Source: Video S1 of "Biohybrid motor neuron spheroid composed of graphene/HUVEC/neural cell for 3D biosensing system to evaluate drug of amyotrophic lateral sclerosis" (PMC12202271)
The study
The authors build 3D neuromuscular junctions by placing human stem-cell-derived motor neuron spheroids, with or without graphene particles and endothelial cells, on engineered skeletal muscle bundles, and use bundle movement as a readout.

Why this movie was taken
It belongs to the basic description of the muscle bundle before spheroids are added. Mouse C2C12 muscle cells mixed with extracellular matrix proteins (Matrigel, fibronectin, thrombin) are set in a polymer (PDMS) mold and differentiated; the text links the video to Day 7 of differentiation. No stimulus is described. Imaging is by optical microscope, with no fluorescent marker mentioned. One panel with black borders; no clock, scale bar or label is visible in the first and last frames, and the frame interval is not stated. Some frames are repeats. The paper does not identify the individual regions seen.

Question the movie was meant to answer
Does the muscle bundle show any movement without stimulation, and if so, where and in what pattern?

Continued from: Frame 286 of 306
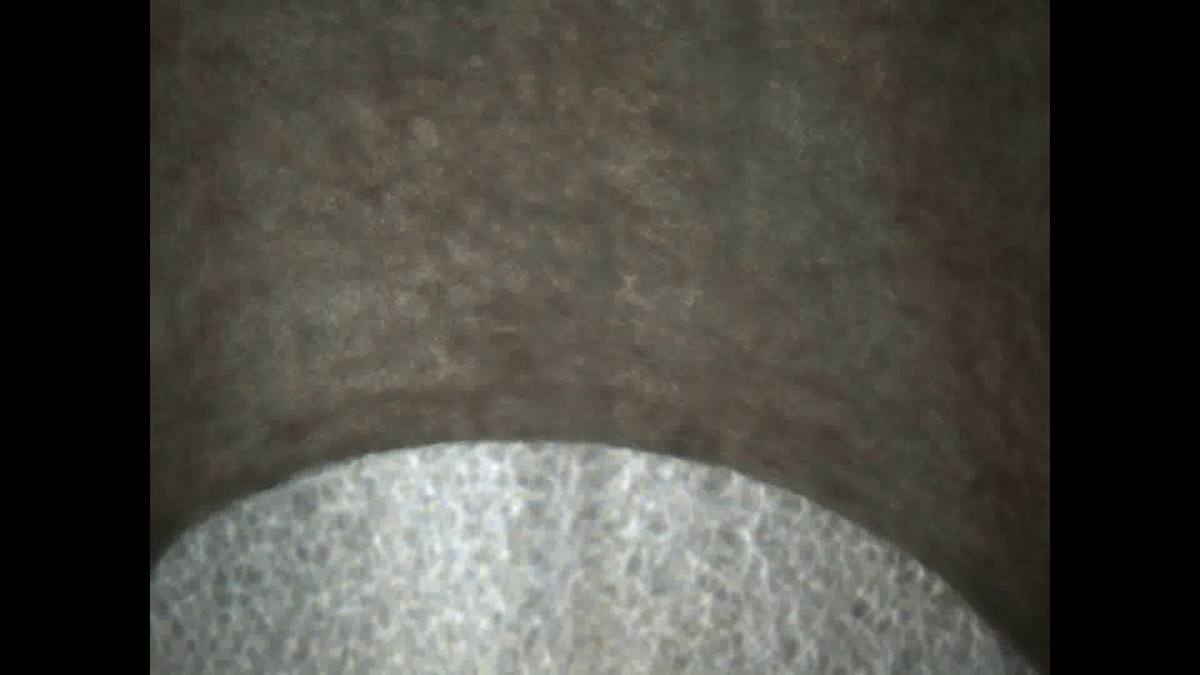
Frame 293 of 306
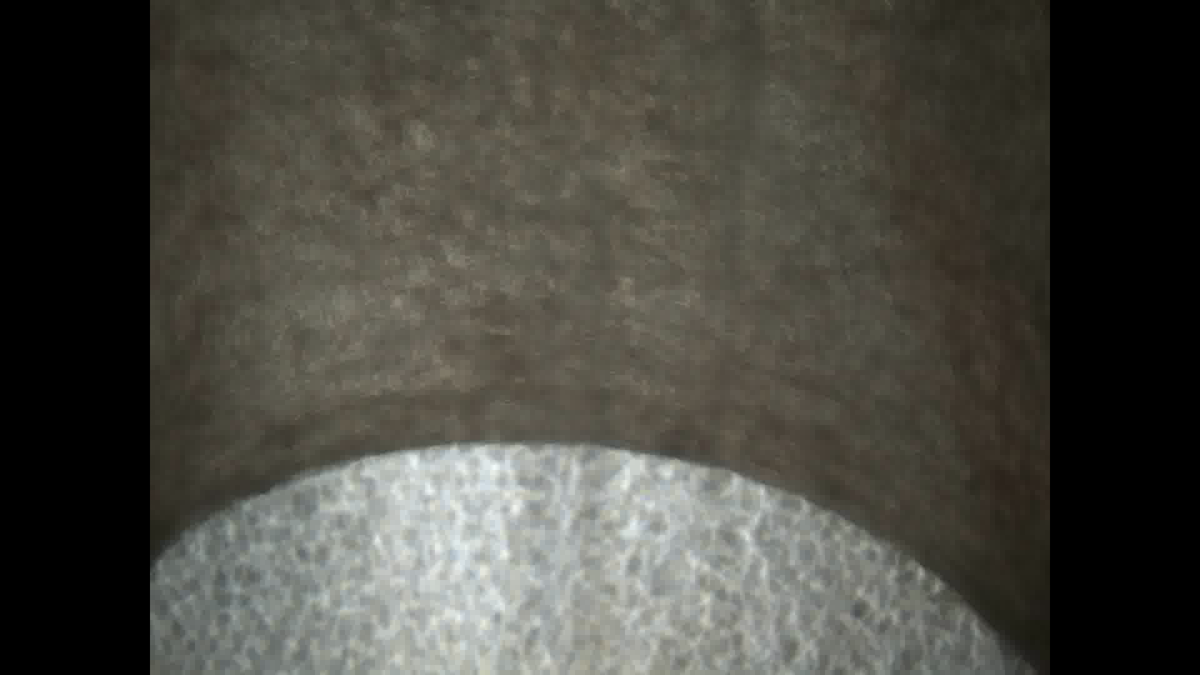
The bundle makes by far its largest movement, in a new direction, and recoils. By frame 289 all the visible tissue has swung toward the shorter shoulder and into the opening, on average by about 4% of the field's width and by more than 5% near that shoulder. The whole margin advances over the opening, most at the crest. By frame 293, one sampled image later, nearly all of this has reversed, with a small remainder in the same direction; the mesh stays still, ruling out stage drift.

Edge myotubes alone are an unlikely source, because deep tissue moves almost as far as the edge. The tissue travels about twice as far beside the shorter shoulder as at the end of the longer one, and the visible part stretches overall. A strong contraction beyond the shorter shoulder, outside the field, therefore seems more likely than shortening within view. A disturbance of the whole bundle is possible, but the uneven displacement shows real deformation of the tissue.

The shift at frame 286 was toward the opposite shoulder, so it was not the onset of this movement. As at frame 166, a strong pull toward the shorter shoulder follows directly on a pull the other way, which could reflect stretch or spreading depolarization exciting an opposing muscle, or chance. Quick, nearly complete return fits relaxation plus elastic recoil.

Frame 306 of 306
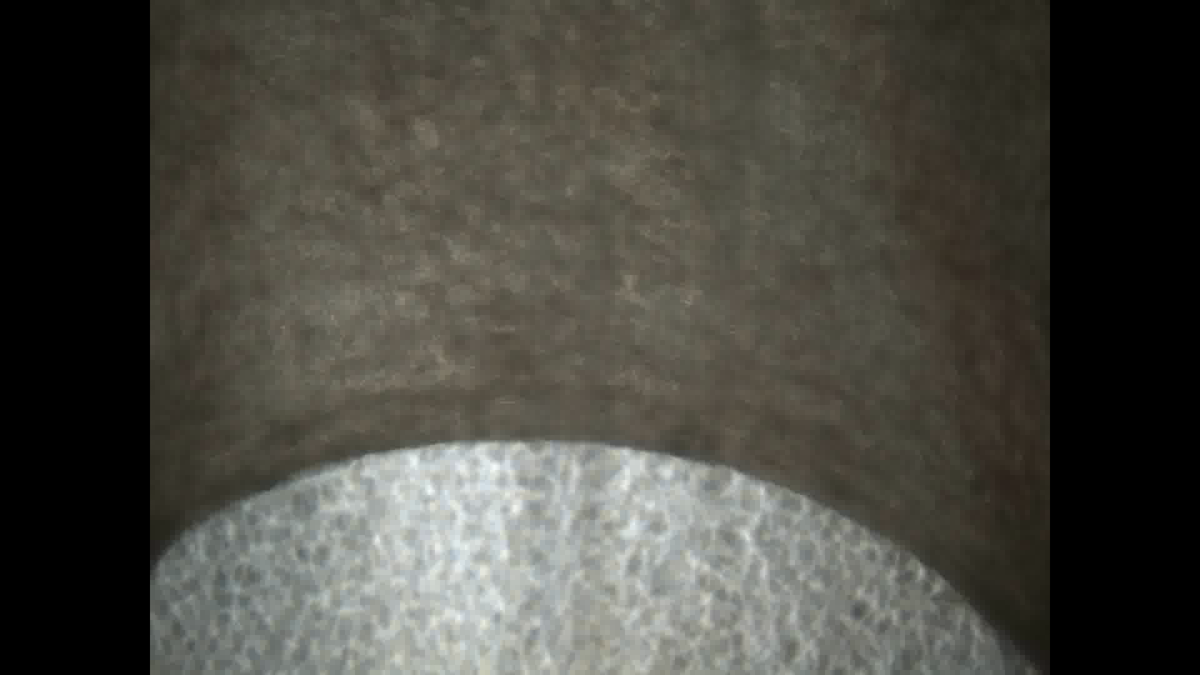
The bundle ends the movie near rest, after one more small movement. The remainder of the large displacement fades by frame 297, as expected when the last cross-bridges release and matrix tension rebalances. At frame 301 all the visible tissue has shifted toward the longer shoulder by about 0.3% of the field's width, much like the shifts at frames 98 and 286, while the mesh keeps its place. This is probably another weak pull in the usual direction, 15 frames after the last and so earlier than the beat would predict. The image hardly changes after frame 301, so whether the tissue stayed there or recoiled is not shown.

Overall, the bundle moves without any described stimulus. Its commonest movement is a brief pull toward the longer shoulder that repeated at nearly even intervals through the middle of the movie. Small edge dips and two large pulls toward the shorter shoulder broke the pattern. Probably several myotube groups depolarize spontaneously and share force through the matrix, the strongest of them outside the field. Movement alone would therefore not prove nerve-driven contraction once spheroids are added; it would need comparison with this muscle-only baseline.

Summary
The tissue is probably a C2C12 muscle bundle at about Day 7, held taut by cell traction and stretched matrix, with no spheroids in view. In such muscle, myotubes that depolarize without nerve input release calcium from the sarcoplasmic reticulum and shorten; calcium reuptake and elastic matrix then restore the resting shape. The movie shows tissue movement, not voltage or calcium.

The commonest movement carried all the visible tissue toward the margin's longer shoulder, usually also inward, by about 0.4 to 1.2% of the field's width. It appeared at frames 20, 65, 98, 128, 155, 185–189, 212 and 263, with weak versions at 286 and 301. Recoil was usually complete within one or two sampled images. Twice, just after such a pull, the tissue swung toward the shorter shoulder: inward by about 2% at 166–170, and into the opening by about 4% at 289, the largest movement. Slight dips of the margin into the opening, about 0.2%, were seen at 43, 223 and 248. The arch ended close to its starting shape, so resting tension survived.

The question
Yes, the bundle moves with no stimulus described: tissue shifts and returns while the mesh beyond stays still. Nearly all the visible tissue moves together, on both sides of the crest. The margin changes most where the motion crosses it and little where tissue slides along it. The usual pull was close to rhythmic from frame 65 to 212, with six onsets 27 to 33 frames apart. It came less evenly before and after, and the small dips and large reversed pulls did not follow that beat.

The movie cannot show where contractions start. In the usual pull the visible tissue is displaced and slightly stretched rather than shortened, so the source is probably outside the field. Fresh images come only about every four frames, sometimes eight, so peaks, hold times and very brief twitches are missed, and the unknown frame interval prevents a rate in seconds.

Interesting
1. The usual pull kept a nearly even spacing through the middle of the movie, and the reversed pull at 166–170 did not visibly reset it. A self-exciting group of myotubes may act as a pacemaker. Cultured rat myotubes can fire spontaneous, partly synchronized bursts of action potentials (PMC5095645). Confidence is moderate for the rhythm, low for the cause. Longer, faster recording with wide-field calcium imaging could locate the source; tetrodotoxin or local ablation would test dependence on sodium channels or that site.

2. Both large pulls toward the shorter shoulder (166–170, 289) came directly after a pull the other way. Stretch or spreading depolarization may excite opposing muscle, but two cases could be chance, and an outside disturbance is possible at 289. Confidence is high for the movements, low for the link. Force recorded at both ends, repeated with a myosin inhibitor such as blebbistatin, would test it.

3. Margin dips at 43, 223 and 248 faded with depth, whereas the other pulls carried the whole sheet. Edge-aligned myotubes may contract separately. Confidence is low to moderate, since the dips are small. Regional calcium imaging, with staining for myotube alignment, could test this.

